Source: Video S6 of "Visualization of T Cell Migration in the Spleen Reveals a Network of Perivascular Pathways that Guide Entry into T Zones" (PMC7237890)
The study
The authors use intravital two-photon microscopy of the surgically exposed spleen in anaesthetised mice to ask how circulating T cells travel between the red pulp and the T zones of the white pulp.

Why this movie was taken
It is part of working out what the "T cell tracks", elongated accumulations of T cells outside the T zone, are made of. hCD2-DsRed mice (endogenous T cells red) received GFP+ red blood cells (green) intravenously minutes before imaging. Thin volumes were used to speed up acquisition. Three examples play in turn: near a T zone (18-µm z stack; T zone labelled, scale bar 20 µm), further toward the red pulp (36 µm), and an area with several tracks (60 µm). Clock in min:sec; it may restart with each example. The last usable frame is greyscale with drawn red lines; which channel is shown and what the lines mark are not stated.

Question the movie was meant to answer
Where and how do the red blood cells move relative to the T cell tracks?

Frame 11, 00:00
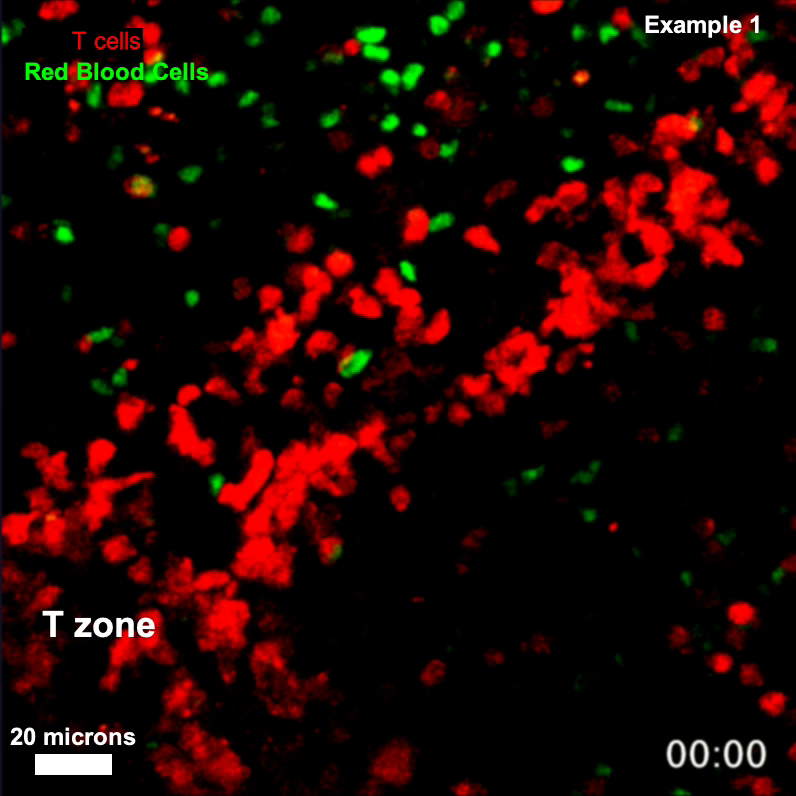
The spleen filters blood through an open circulation: arterioles run through the white pulp, and many of their terminal branches empty into the red pulp, where blood cells percolate through a reticular meshwork before reaching venous sinuses. T cells arrive with that blood but must then leave it and crawl to the T zone, a region built by stromal cells and their chemokines. GFP+ red blood cells, which cannot crawl, act as passive tracers here: fast passage would reveal a confined vessel, slow drift open red pulp, and absence tissue outside the flow.

At this moment DsRed+ T cells extend from the T zone as a crowded track, split along part of its length into two roughly parallel bands with a sparsely populated space between them. Labelled red cells are numerous on one flank, probably red pulp, sparser on the other, and almost absent from the T zone. A few lie among the T cells, including a bright one within the space between the bands. That arrangement would suit T cells gathered around a vessel, but the space could also hold unlabelled stroma or other leukocytes, and unlabelled red cells would be invisible. One frame cannot show flow, so whether blood runs through this gap remains open.

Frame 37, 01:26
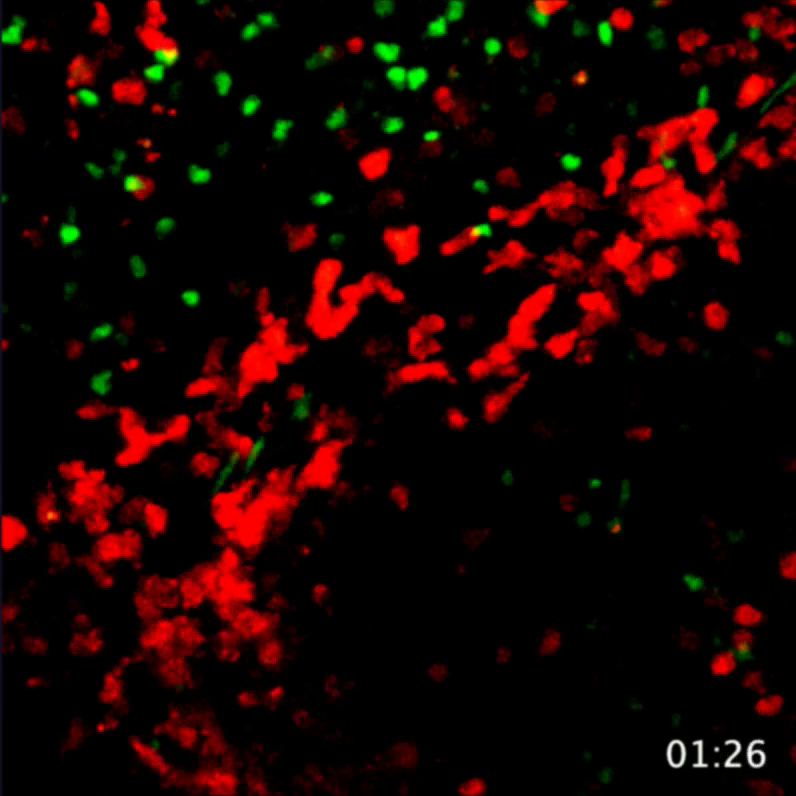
Blood is flowing fast through the space between the two T cell bands, so that gap is best read as a vessel within the track. The bright red cell seen there at the start has been replaced within seconds, and different labelled cells occupy the space at successive moments. Thin streaks lie along the axis from 00:10, and at 01:16 one runs about 85 µm along the outer half of the track and is gone five seconds later. That is more than ten red-cell lengths, so it is a cell drawn out by rapid movement during the scan, or several in file, and not one cell squeezed in a narrow lumen. Individual passages cannot be followed, so flow direction is unresolved.

By contrast, many red cells in the probable red pulp stay within a few micrometres over 86 seconds, probably held up in the reticular meshwork.

The T cells lengthen, bend and rearrange, yet both bands persist. That fits crawling on a scaffold outside the vessel rather than being carried by blood, but neither the vessel wall nor the scaffold is labelled. Their net movement leans toward the T zone by roughly 1 µm/min, which is still uncertain over so short a time.

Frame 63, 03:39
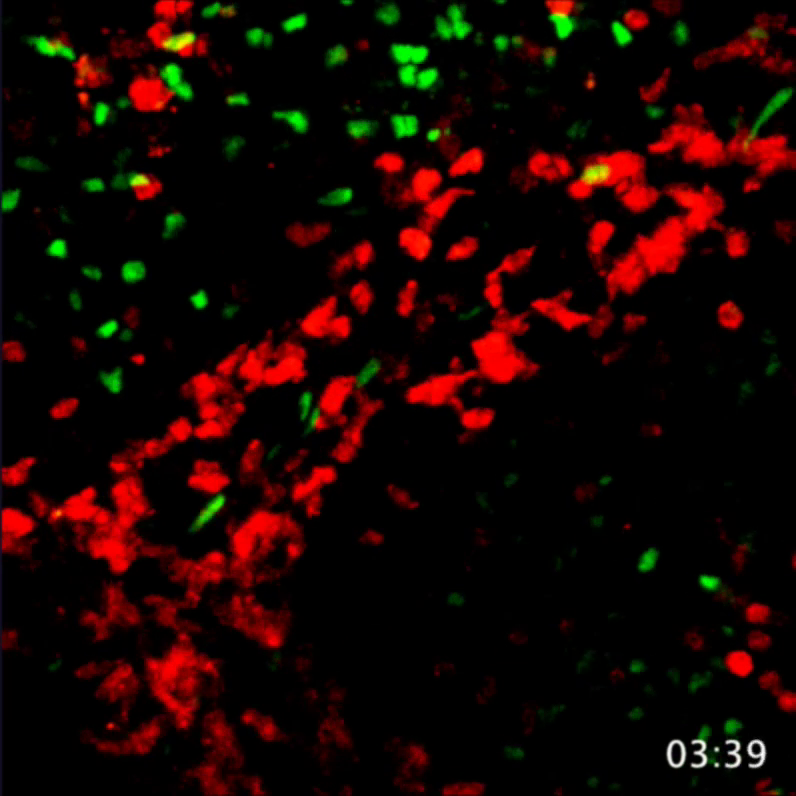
The vessel inside the track keeps carrying fast blood and now shows a side branch. Streaks of nearly 50 µm lie along the outer part of the axis at 01:31 and 01:47, each gone by the next view and far too long for one deformed cell. Other streaks leave that line: at 02:27, 03:18 and 03:34 labelled cells lie on nearly the same steeper route between T cells of the band facing the probable red pulp, and at 03:18 one streak bends from it into the gap. At 03:29 a streak follows the axis again. Two repeated routes meeting at one place suggest a fork, although its walls are unlabelled and flow direction still cannot be read.

Several red cells in the probable red pulp, including a tight cluster, have barely moved in over two minutes, so fast transit is concentrated in the track. A few elongated red cells also linger for up to about 20 seconds in the gap near the T zone, so flow there is uneven or these cells lie at another depth.

The T cells keep to both sides of the gap, but their motion is not random. On average they drift toward the T zone by about 1.3 µm/min, while red cells in the probable red pulp do not. This fits biased crawling along the vessel's outside, perhaps on perivascular stroma.

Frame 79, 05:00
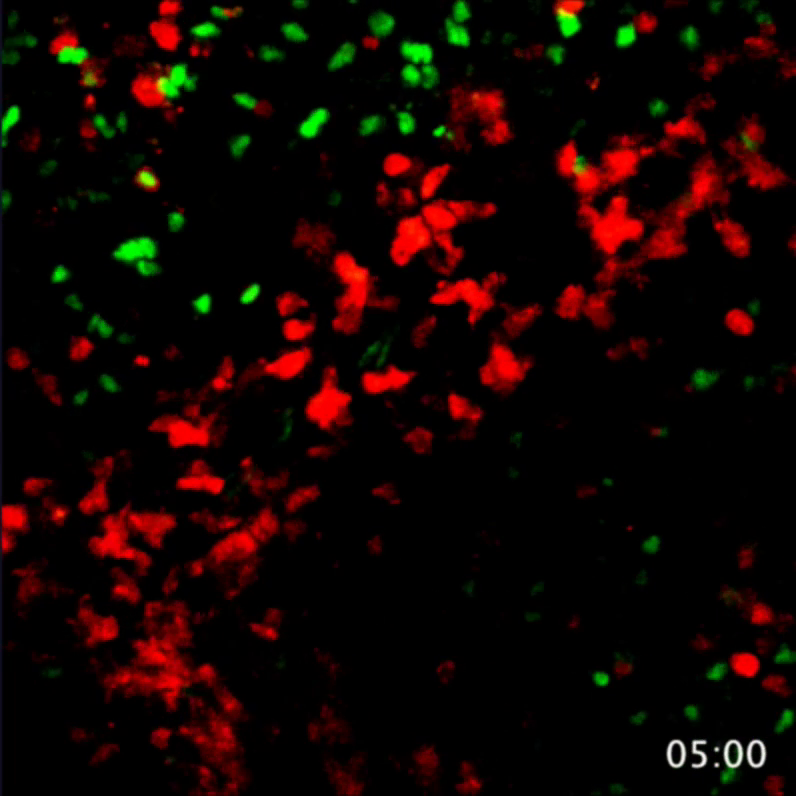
The vessel inside the track is still perfused, and labelled cells pass through it intermittently. Streaks about 20 to 27 µm long lie along the axis at 03:44, 04:04, 04:20 and 04:35, and at 04:09 one follows the steeper side route seen before. By 04:50 the channel is almost clear of labelled cells, and faint ones return by 05:00. Because only some red cells are labelled, such gaps need not mean that flow stopped.

Not every red cell in the track is in the stream. One elongated cell, or a succession of them, stays against the same T cells midway along the track from 04:09 to 04:45, and one beside the T cell band far from the T zone stays for the whole interval. In the probable red pulp a cluster forms by 04:35 and is still there at 05:00, as though cells are lodging in the meshwork.

Midway along the track, T cells stretch, bend and regroup, and some come to overlie or border the path where streaks ran. They may be crawling over or under the vessel, consistent with a sleeve around it, although the dimming, blurring T cell signal suggests that the tissue also shifted in depth. Over the whole example the T cells drift toward the T zone by about 1.4 µm/min on average, with more than twice as many cells clearly moving toward it as away; T cells and red cells outside the track show no such drift.

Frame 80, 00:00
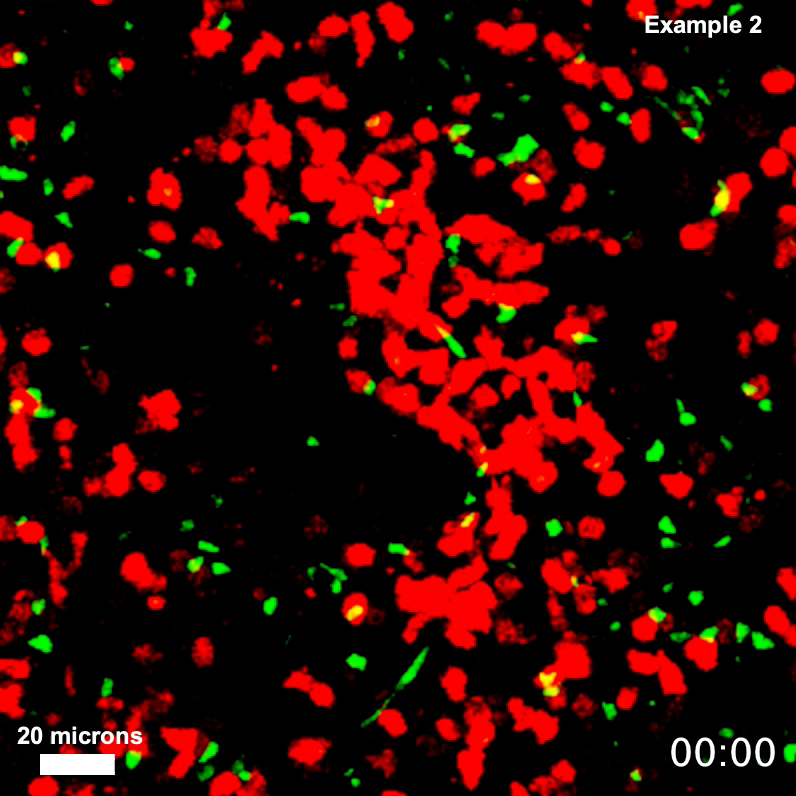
This is a second site, further toward the red pulp, so nothing here continues from the first example. T cells again gather into a long track, even with no labelled T zone in view: DsRed+ cells pack into a curving cord, while single T cells and labelled red cells are scattered through the surroundings, as expected of blood-filled red pulp. One bordering area holds few of either; it may be tissue outside the blood flow, perhaps a B cell follicle, but is unlabelled.

No continuous gap divides this track. A sleeve of T cells around a vessel could look solid in this deeper stack, because cells above and below the lumen are projected onto it. One elongated red cell lies along the track axis, and beyond a T cell cluster at one end a tapering streak reaches over 25 µm, several red-cell lengths. Both hint at rapid flow, although a single view cannot establish it. Red cells overlapping T cells may simply lie at different depths.

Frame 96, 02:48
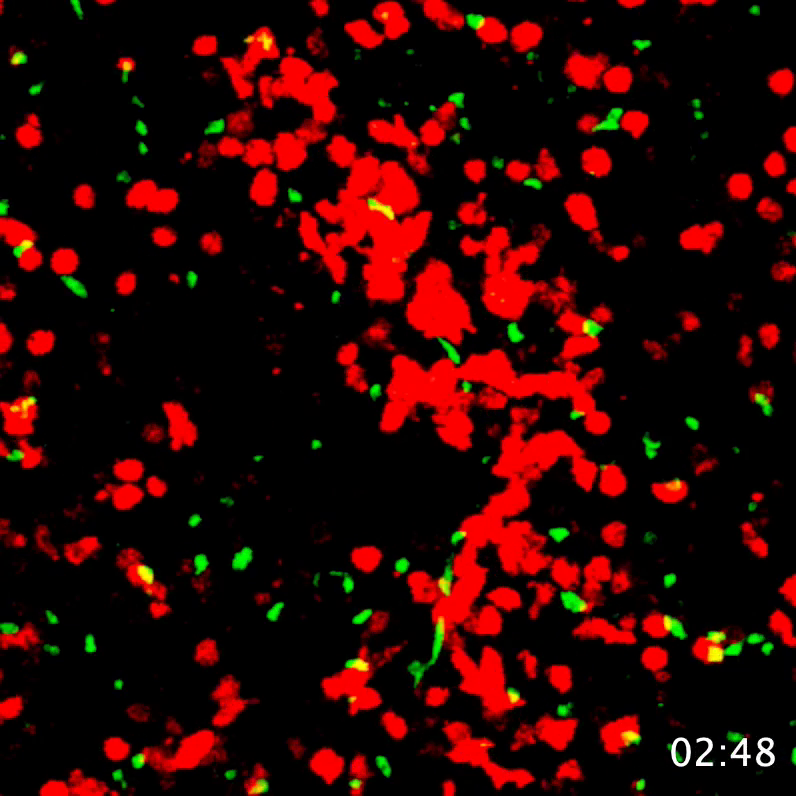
The second track also follows a perfused vessel. At 00:24 labelled blood draws a streak about 40 µm long through the packed T cells of the middle track, several red-cell lengths and gone within one interval, and at 00:48 only a thin remnant lies on the same line. The long streak beyond the T cell cluster at the lower, open end is gone by 00:24, but that path is used again: a short thick streak lies on it at 01:12, and by 02:48 labelled material runs beside the T cells, bends, then flares into a small fork. Rapid cells in one curving or branching channel would explain both ends; an outlet into red pulp is a guess, and flow direction is unresolved.

Not every red cell along the track is in that stream. One overlapping the upper T cells persists in all views, perhaps lodged or at another depth, and another beside the lower track barely moves. The elongated red cell seen at the start has counterparts close to the same place at 02:00 and 02:48, near the lower end of the 00:24 streak, so cells may slow or pause there.

T cells bridge an earlier gap in the lower track, forming a narrow cord beside the streak path, as expected of crawling along the vessel's outside, without clear net travel.

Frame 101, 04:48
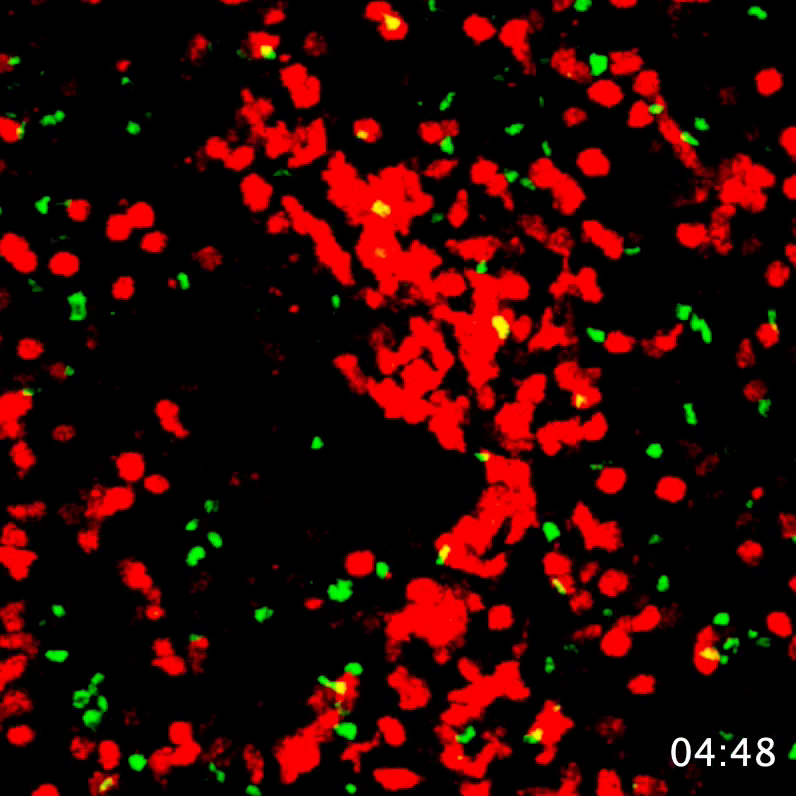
The vessel beside the lower track is still perfused, in intermittent bursts. At 03:12 a streak nearly 50 µm long, many red-cell lengths, runs from the T cell cord into the red-pulp-like side, on the path used at 02:48. It is gone at 03:36, a shorter one is there at 04:00, and the path is empty afterwards. Repeated use of one route supports a fixed channel, though its direction is still unreadable. At 04:00 and 04:24 shorter streaks lie in the middle track, on the line of the 00:24 passage, so that route too is being reused.

Fast flow is not exclusive to this track: a thin streak appears off to one side at 04:00, and by 04:48 a stretched T cell lies there, perhaps along another vessel.

The T cells move independently of the blood. Those in the middle of the track merge across an earlier gap, overlapping a red cell that has hardly moved since 02:48, while the lower cord breaks and leaves a compact cluster. This is rearrangement by crawling, probably along a perivascular scaffold, without clear net advance.

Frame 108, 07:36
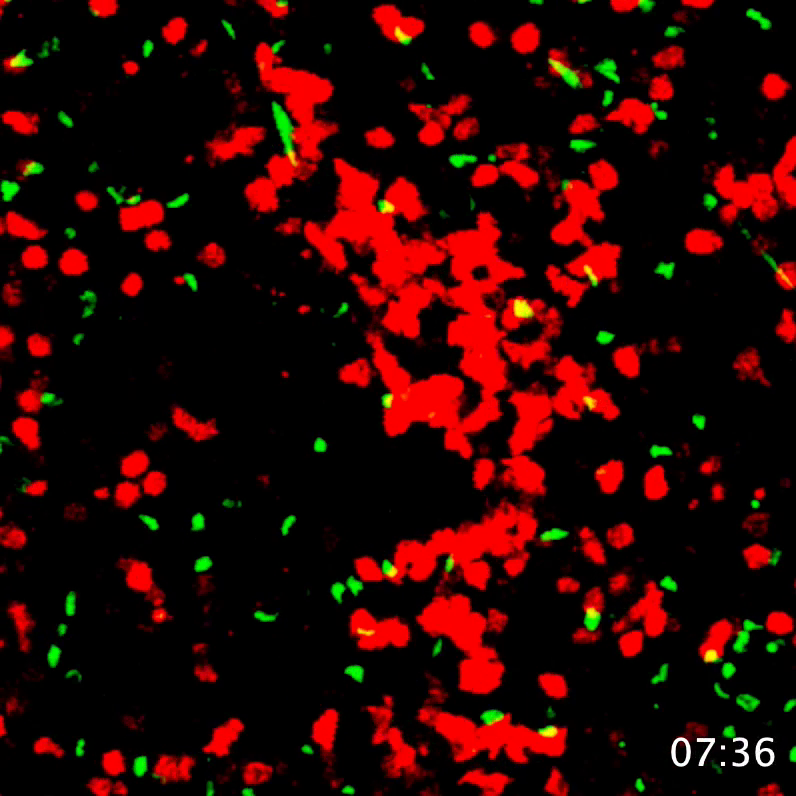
The upper and middle parts of this track show repeated fast blood flow, making a vessel running through much of its length more likely. At 05:12 a labelled streak nearly 40 µm long follows the track axis, between a side strand of T cells and the main mass. At 05:36 a tapering one lies deeper among the T cells, at 06:00 another lies between those two positions, and at 07:36 one appears near the upper end. All join up with the earlier passages through the middle track into a single line. Fast cells would probably clear the field within one 24-second interval, so these are separate passages, and their order does not reveal flow direction. Streaks beside the lower track at 05:36, 06:00 and 07:12 again use the earlier route; repeated streaks well off to one side suggest another perfused vessel.

Meanwhile, the red cell overlapping the upper T cells scarcely moves, so it is outside this stream, lodged or at another depth. The T cells bend and regroup, thinning the join between middle and lower track, yet stay largely out of the bordering sparse area. That fits crawling along a perivascular guide, still without clear net advance.

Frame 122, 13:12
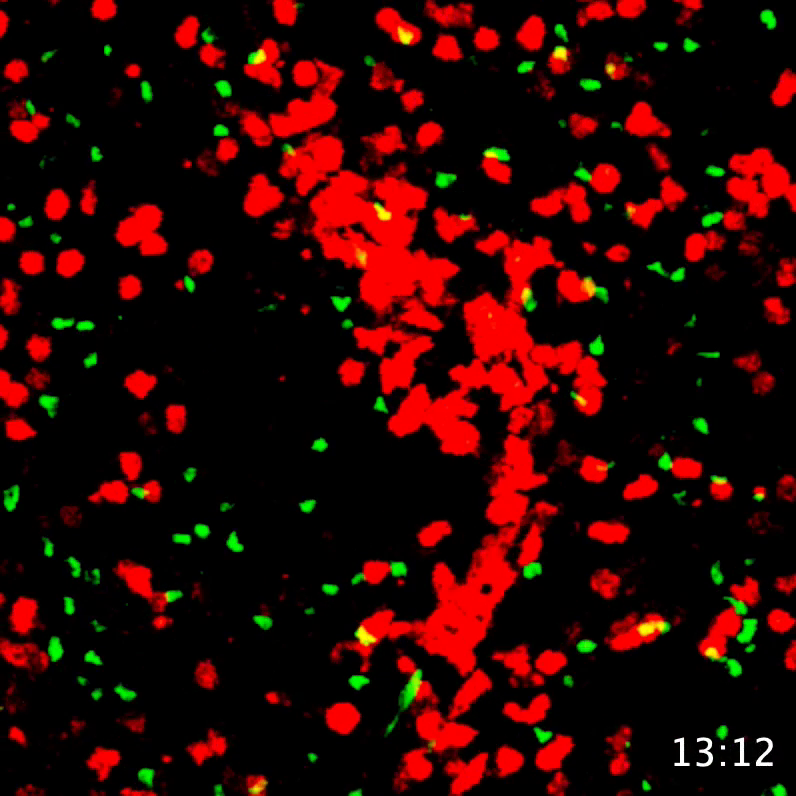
Fast blood again runs through the middle of the track: at 08:48 a labelled streak about 40 µm long lies among the T cells there, on the line used at 00:24 and 05:36, and is gone at the next view. The lower channel is used too. A faint streak at 08:24 and a tapering one at 13:12 lie at almost the same place beside the track, and at 12:00 a streak about 22 µm long lies against the rebuilt lower cord, so blood passes right alongside these T cells. Flow direction stays unreadable.

Meanwhile the T cells have rebuilt the thin join between the middle and lower track. Contact is continuous by 09:36, and at 12:24 and 13:12 they form a dense cord curving around the sparse area, replacing the looser, side-spreading group. They probably crawled back onto the same perivascular route, which suggests the guide outlasts any particular arrangement of cells, without clear net advance.

The red cell overlapping the upper T cells hardly moves while T cells regroup around it, so it is probably lodged outside the stream or lies at another depth. A lone red cell within the sparse area is equally still, consistent with tissue outside the flow.

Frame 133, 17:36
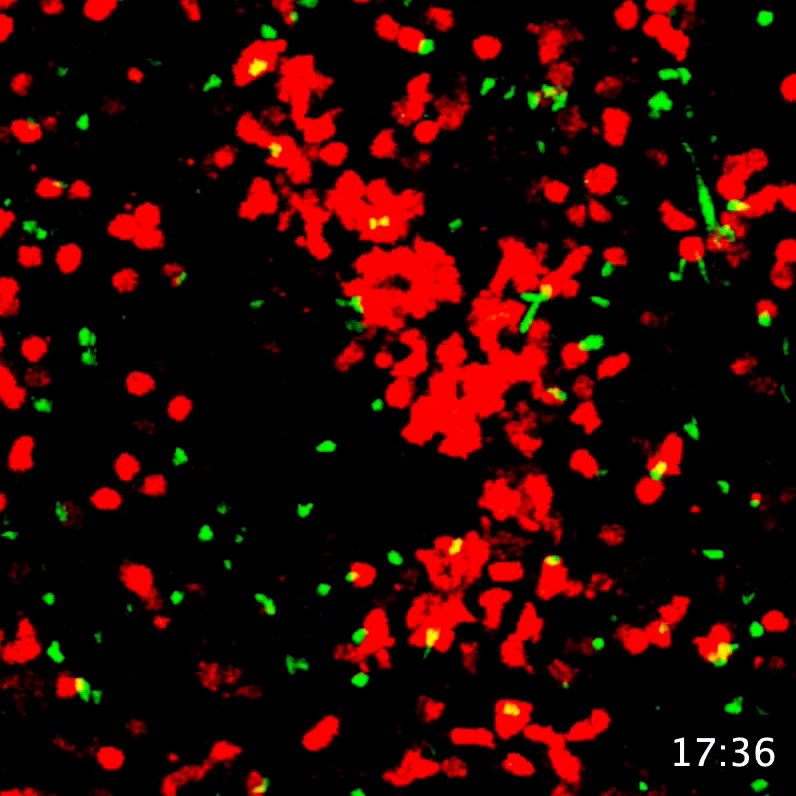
The T cell cord loosens again while blood flow along the track persists. The dense lower cord of 13:12 thins from 14:48, and by 16:48 gaps divide the middle mass from a short bridging group and lower clusters. The T cells are probably crawling at different speeds along the perivascular route; no shared advance is clear.

At 14:48 a straight DsRed+ streak enters the upper track and is gone by 15:12. Close to 40 µm of it is clear of other cells, four or more T cell lengths, and it passes within a few micrometres of where a red cell streak lay at 07:36. It is probably a T cell swept through the vessel by blood, although several stretched cells in file could look similar. If so, the track holds both crawling and blood-borne T cells.

Labelled red cells streak near the lower end at 14:00, 14:24, 15:12 and 16:48, again close to the established route, and at 15:36 one lies in the middle track on its usual line. A long streak at 17:36 also supports the second vessel off to one side. Meanwhile, the red cell among the upper T cells and the lone one in the sparse area barely move.

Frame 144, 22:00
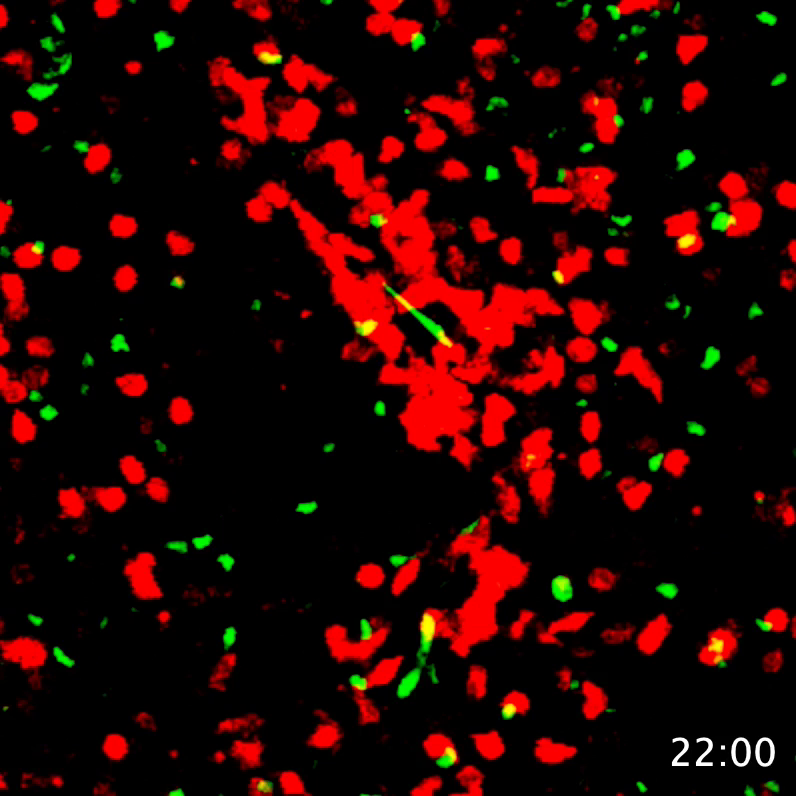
The vessel within the track now reveals a longer continuous course. At 21:12 labelled blood draws a gently curving streak, about 75 µm or some ten T cell lengths, down the upper track. At 21:36 and again at 22:00 shorter streaks of 25 to 30 µm lie almost end to end with that path, deeper in the middle track between a T cell strand and the main mass. These are probably separate passages through one lumen with T cells on both sides, which is the strongest sign yet that this track ensheathes a vessel. Their order does not establish flow direction.

The 21:12 streak passes close beside the red cell among the upper T cells without dislodging it, so that cell is probably outside the lumen. Fast blood also streaks near the lower end at 18:24, 20:48 and 22:00, and the vessel off to one side is again perfused at 21:12.

Meanwhile the scattered lower T cells regroup into a compact cord by about 19:12, separated from the middle mass by a gap, and remain a compact group at 22:00. They are probably crawling along the same guide, still without clear net advance.

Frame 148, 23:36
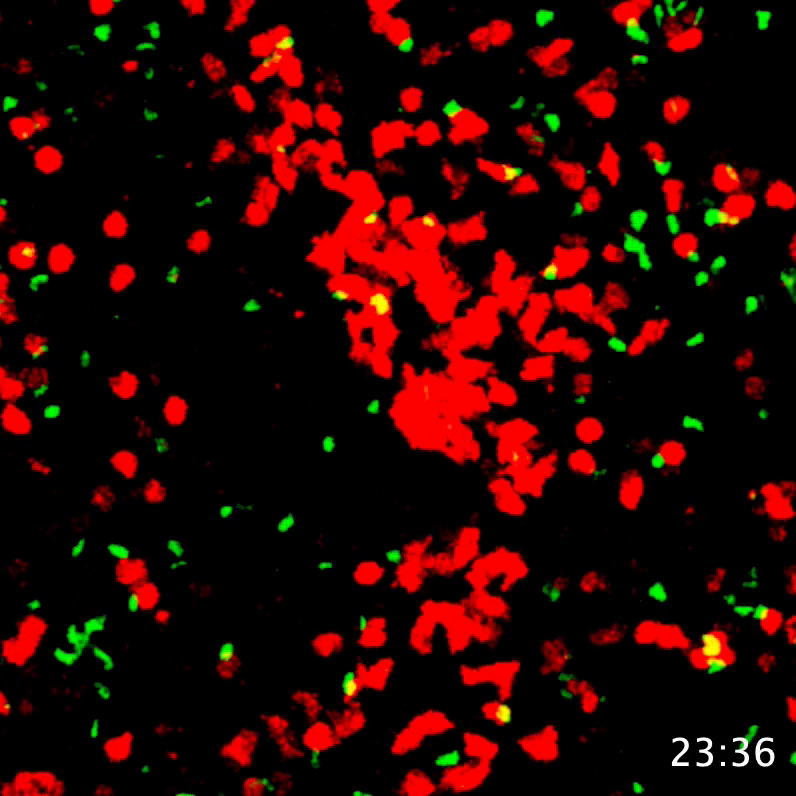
Blood is still passing repeatedly through a fixed channel inside the track. The middle streak of 22:00 is gone by 22:24, and at 22:48 another lies on almost the same line, in the gap between the T cell strand and the main mass, while a second streak follows the upper end. By 23:12 both have cleared and streaks appear lower down, one of them among the T cells of the lower cord. None is evident at 23:36, but the middle gap remains open, as expected of a lumen that persists between labelled passages. This upper, middle and lower sequence need not be one cohort of cells, so it does not prove flow direction.

The lower T cells, still joined to the middle mass at 22:48, have broken into looser groups by 23:36, another rearrangement without clear net advance. The red cell among the upper T cells stays put, but the one in the T cell strand has shifted by roughly a T cell's width, so it is not firmly fixed; neighbouring T cells may be nudging it.

